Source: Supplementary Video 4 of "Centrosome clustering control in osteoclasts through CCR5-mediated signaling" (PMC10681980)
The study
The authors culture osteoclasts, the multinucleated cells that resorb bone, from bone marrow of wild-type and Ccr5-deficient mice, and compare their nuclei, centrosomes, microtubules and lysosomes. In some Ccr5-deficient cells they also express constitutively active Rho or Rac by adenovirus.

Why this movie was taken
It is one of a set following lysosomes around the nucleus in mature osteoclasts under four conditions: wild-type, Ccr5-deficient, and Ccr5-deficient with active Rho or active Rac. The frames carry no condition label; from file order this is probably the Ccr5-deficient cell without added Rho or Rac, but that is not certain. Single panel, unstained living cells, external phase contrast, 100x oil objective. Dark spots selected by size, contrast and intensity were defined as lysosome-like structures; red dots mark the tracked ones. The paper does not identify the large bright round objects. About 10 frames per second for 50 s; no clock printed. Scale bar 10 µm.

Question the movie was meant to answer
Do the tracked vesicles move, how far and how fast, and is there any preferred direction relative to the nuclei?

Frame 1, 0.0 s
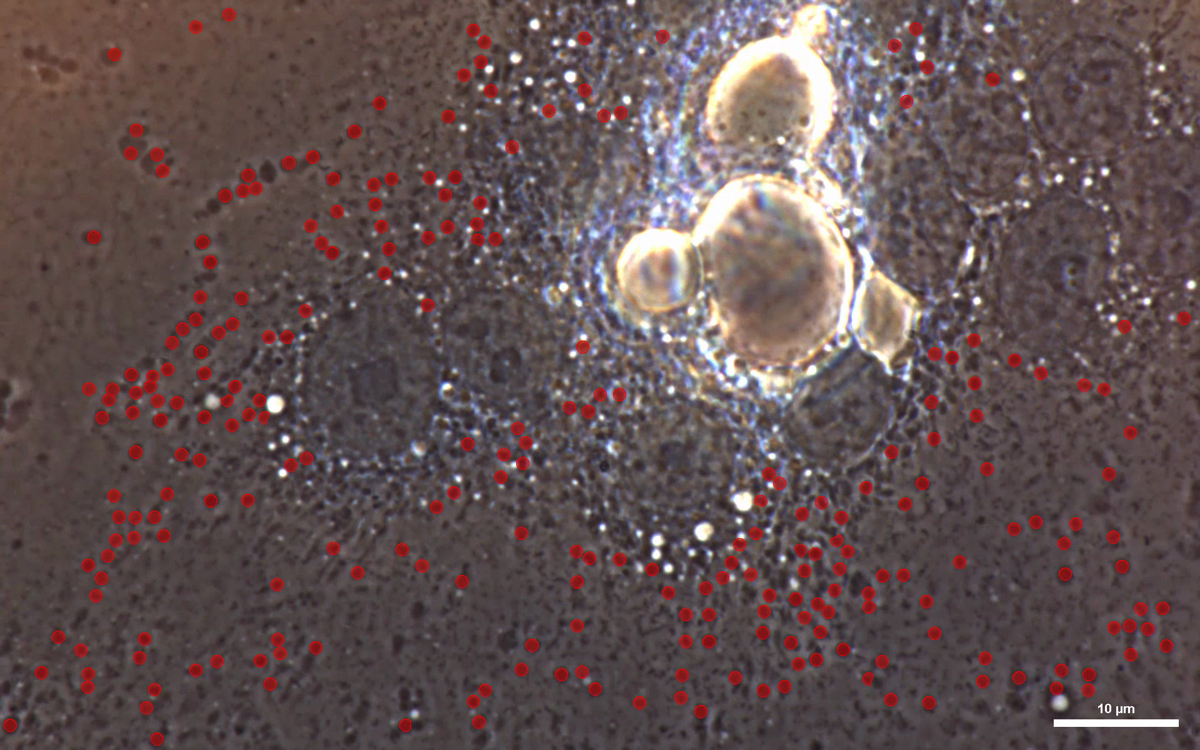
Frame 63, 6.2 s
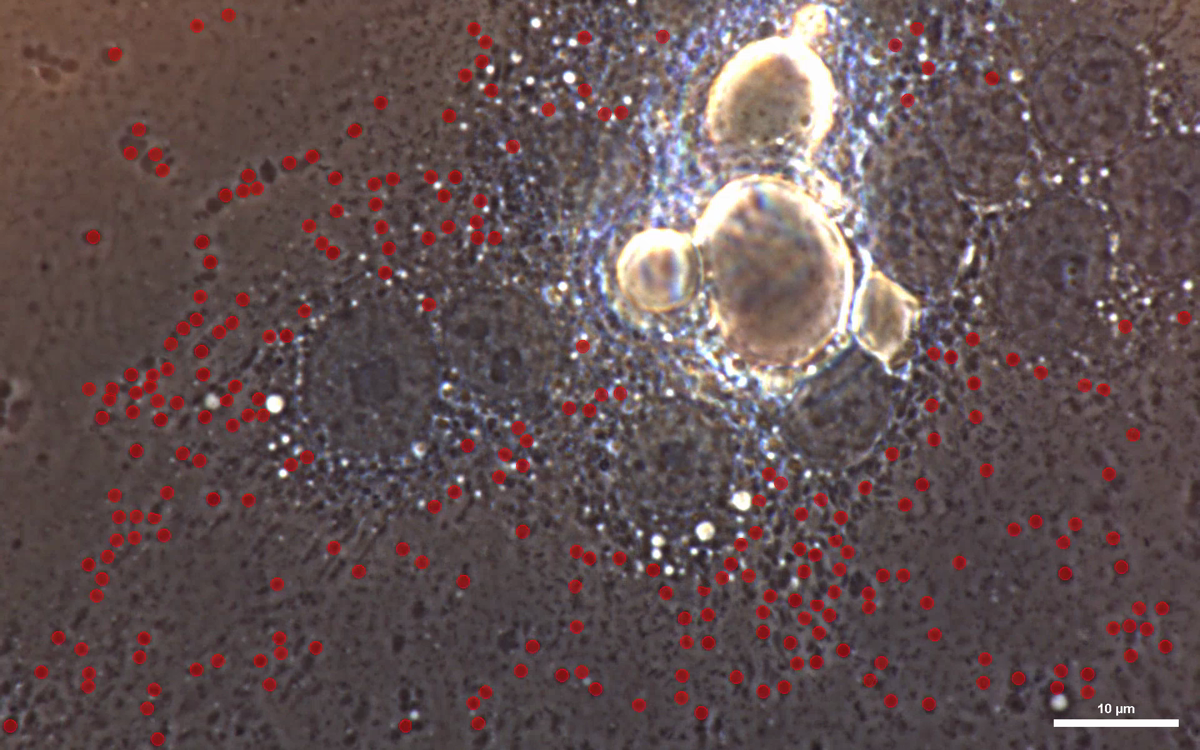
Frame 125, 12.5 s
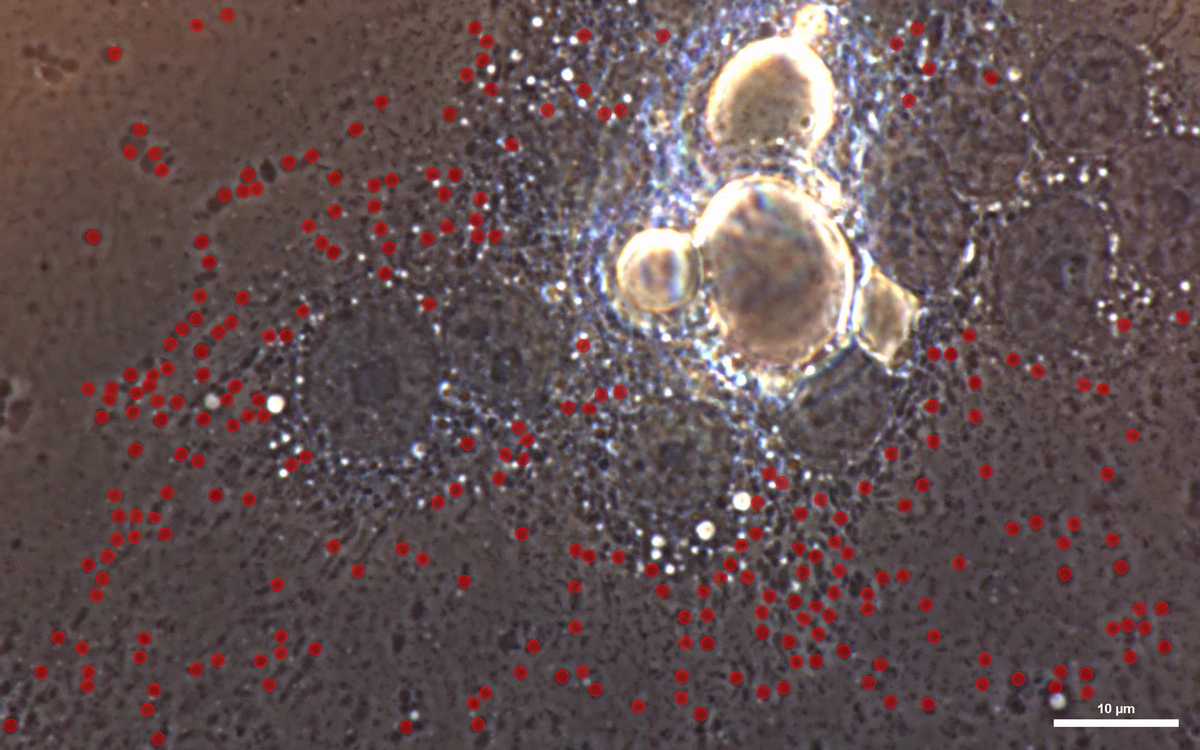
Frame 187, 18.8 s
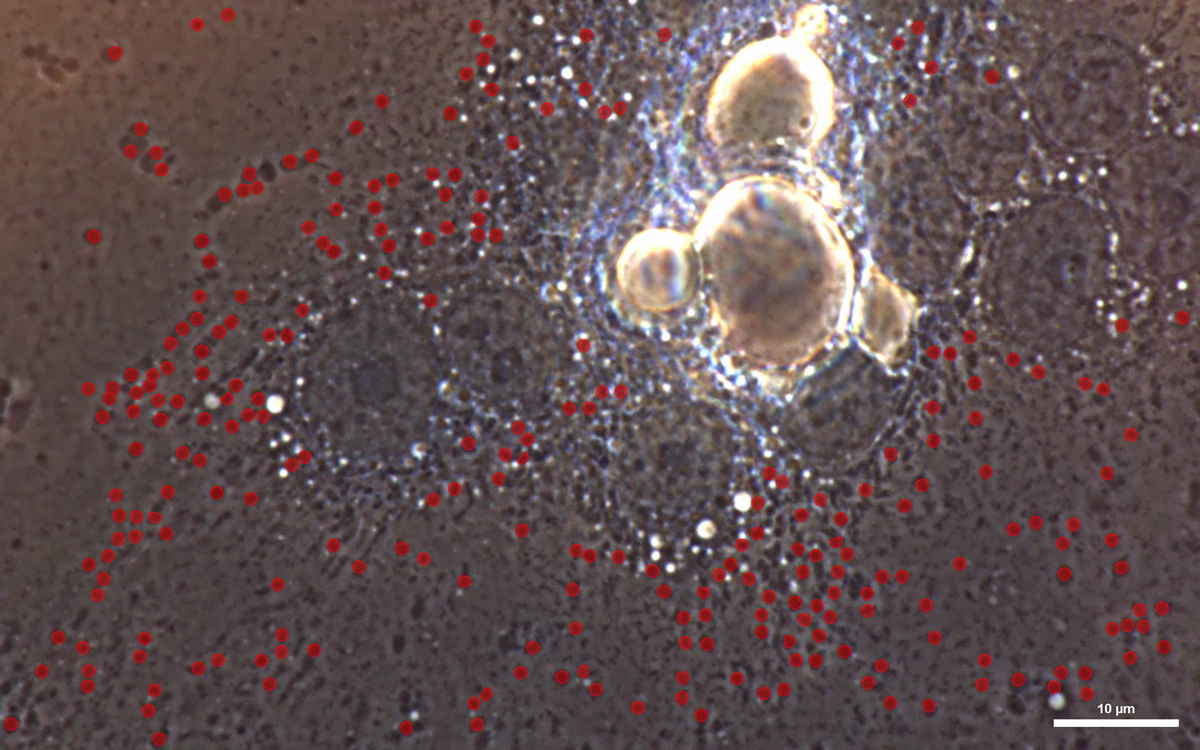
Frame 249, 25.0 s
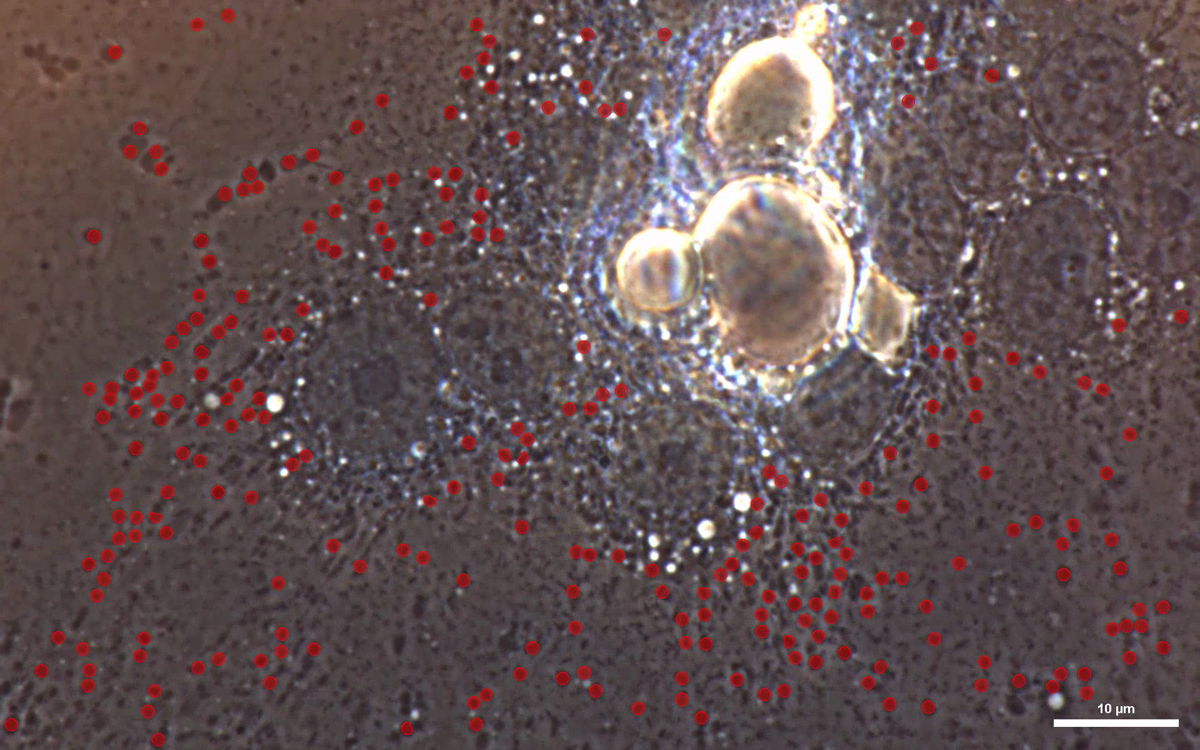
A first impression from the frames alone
The left-hand cytoplasm may slide as one sheet past stationary nuclei, while the lower central cytoplasm goes the other way. The notes read the regional drifts as opposing: vesicles below the left nucleus move toward it by about 0.6 µm, and those above the left pair move away by about 0.7 µm. In the frame of the dish these are the same direction at similar size, so cytoplasm on both sides of nearly fixed nuclei appears to move together. Vesicles below the lower central nuclei move the opposite way by about 0.3 µm. That describes a sheared or diverging flow, with the nuclei as anchored islands, rather than transport toward or away from nuclei. It would also explain why a nucleus-centred analysis finds almost no net bias. In other cells, actomyosin contraction drives such flows, and CCR5, Rho and Rac could affect it; here the cause is a guess. A slow focus or stage drift would not move opposite regions in opposite directions.

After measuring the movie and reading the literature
Cytoplasm stretches slowly away from still nuclei
In one large bone-resorbing cell culture field, granular cytoplasm moves slowly as patches, up in the upper part and down in the lower part at under 1 µm per minute, while the nuclei measured hardly move; the proposed sliding sheet on the left is not there, although small patches of it do move.

What could not be tested comes first: the file has no focus series, visible cell outline, labelled cytoskeleton or drug treatment, and there is one movie per condition. Depth, one cell or two, and cause therefore stay open.

What is seen is collective motion, but not in the pattern first described. I masked the red marks and bright bodies and measured the unmarked granular texture; the method recovered a known synthetic shift. The far-left field drifts up about 2 px in 50 s. After removing that, the four measured nuclei move about 0.1 µm or less, cytoplasm below the lower central nuclei moves down 0.75 µm, and cytoplasm in the upper centre moves up 0.52 µm, roughly 0.6-0.9 µm/min. The motion is steady and the movie halves agree (r=0.89 vertical, 0.60 horizontal). Marked vesicles go the same ways there (+0.55 µm, n=33; -0.55 µm, n=11) and partly follow local texture (r=0.52 and 0.69).

The left side is where the first reading fails. Texture above and below the left nuclei moves by -0.11 and +0.08 µm, close to the drift uncertainty. Ten marked vesicles below left move up by 0.36 µm, probably what the reader saw. At 4 of the 10 the surrounding texture also moves up, and 6 of the 10 outrun it by more than 3 px. So there are moving patches and perhaps individual transport, but no single sheet.

Drift, rotation and magnification together explain 4% of the variance; stretch and shear raise it to 45%, so more than half is local. Close below the central nuclei, two versions of the measurement disagree. Actomyosin or edge spreading as cause is inference.

The same stretch appears in 0 of 3 other tracking movies. Two of the three show clear regional deformation of other shapes and one only weak. In file 6 a 1.1% shrinkage could be contraction or focus.

Figure 5E shows that this is the Rac-CA movie. The paper reports that Rac-CA restored movement toward nuclei. Here vesicles move slightly away from their nearest nucleus (-0.08 to -0.10 µm), the wild-type movie is net inward, and the knockout slightly inward. My tracks are not theirs, so this is a discrepancy to check. For this movie, bulk motion should be subtracted before vesicle direction is read as transport.

Cytoplasm moving as a gel is known in egg extract, and actin flow at osteoclast contacts. I found no report of this granule motion in osteoclasts and score it a new case of a known kind.

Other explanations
1. Stage drift, rotation or focus magnification: similarity R2 0.04 speaks against it as main cause; uniform drift of about 2 px exists. Under 5%. In other6 the similarity fit reaches 0.56 with 1.1% shrinkage, where contraction and magnification cannot be told apart.
2. Left cytoplasm sliding as one sheet (the reader's version): regional texture differs in sign above and below. For it: marked vesicles on both sides move up, the lower ones clearly, and some patches follow. About 5-10%.
3. Directed transport of individual vesicles: would not move unmarked texture, but fits the 6 of 10 below-left vesicles that outrun it. About 10% as main cause.
4. Two neighbouring or overlapping cells moving independently: no border seen in the lower field, not excluded. About 10-15%; overlaps with the best reading.
5. Compression or masking artefact: synthetic shift recovered, dots and texture agree, no keyframe step. Under 3%.

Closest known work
Nearest in kind, PMC7759381 (passages opened): organelles, ER, microtubules and F-actin co-move as a deformable gel under dynein and actomyosin force. Same: collective movement with local stretching. Differs: frog egg extract, labelled networks, measured forces.
Nearest in cell type, PMC5550915 (passages opened): osteoclast actin flows at 3.32±1.94 µm/min in the fusion structure, symmetrically in two touching cells; not in podosome belt or cluster. Differs: actin at contact zones, several times faster than our granules (about 0.6-0.9 µm/min).
PMC9945426 (passages opened): dynamic radiating lysosome network in live osteoclasts; no bulk flow in the passages read.
PMC7031414 (not opened, abstract): review of forces in bulk cytoplasm.
Left as new: opposed regional motion of granular cytoplasm with vesicles partly carried, in 1 osteoclast movie.

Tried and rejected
Left-hand sheet (regional texture against it); rigid drift, rotation, uniform magnification; keyframe jump. My earlier statement that the surroundings of the below-left vesicles do not move was too strong: 4 of 10 do. First dot tracker returned no output and was rewritten. A single affine field fits only 45%. No test of condition: one movie each. Searches in checks found no closer case.

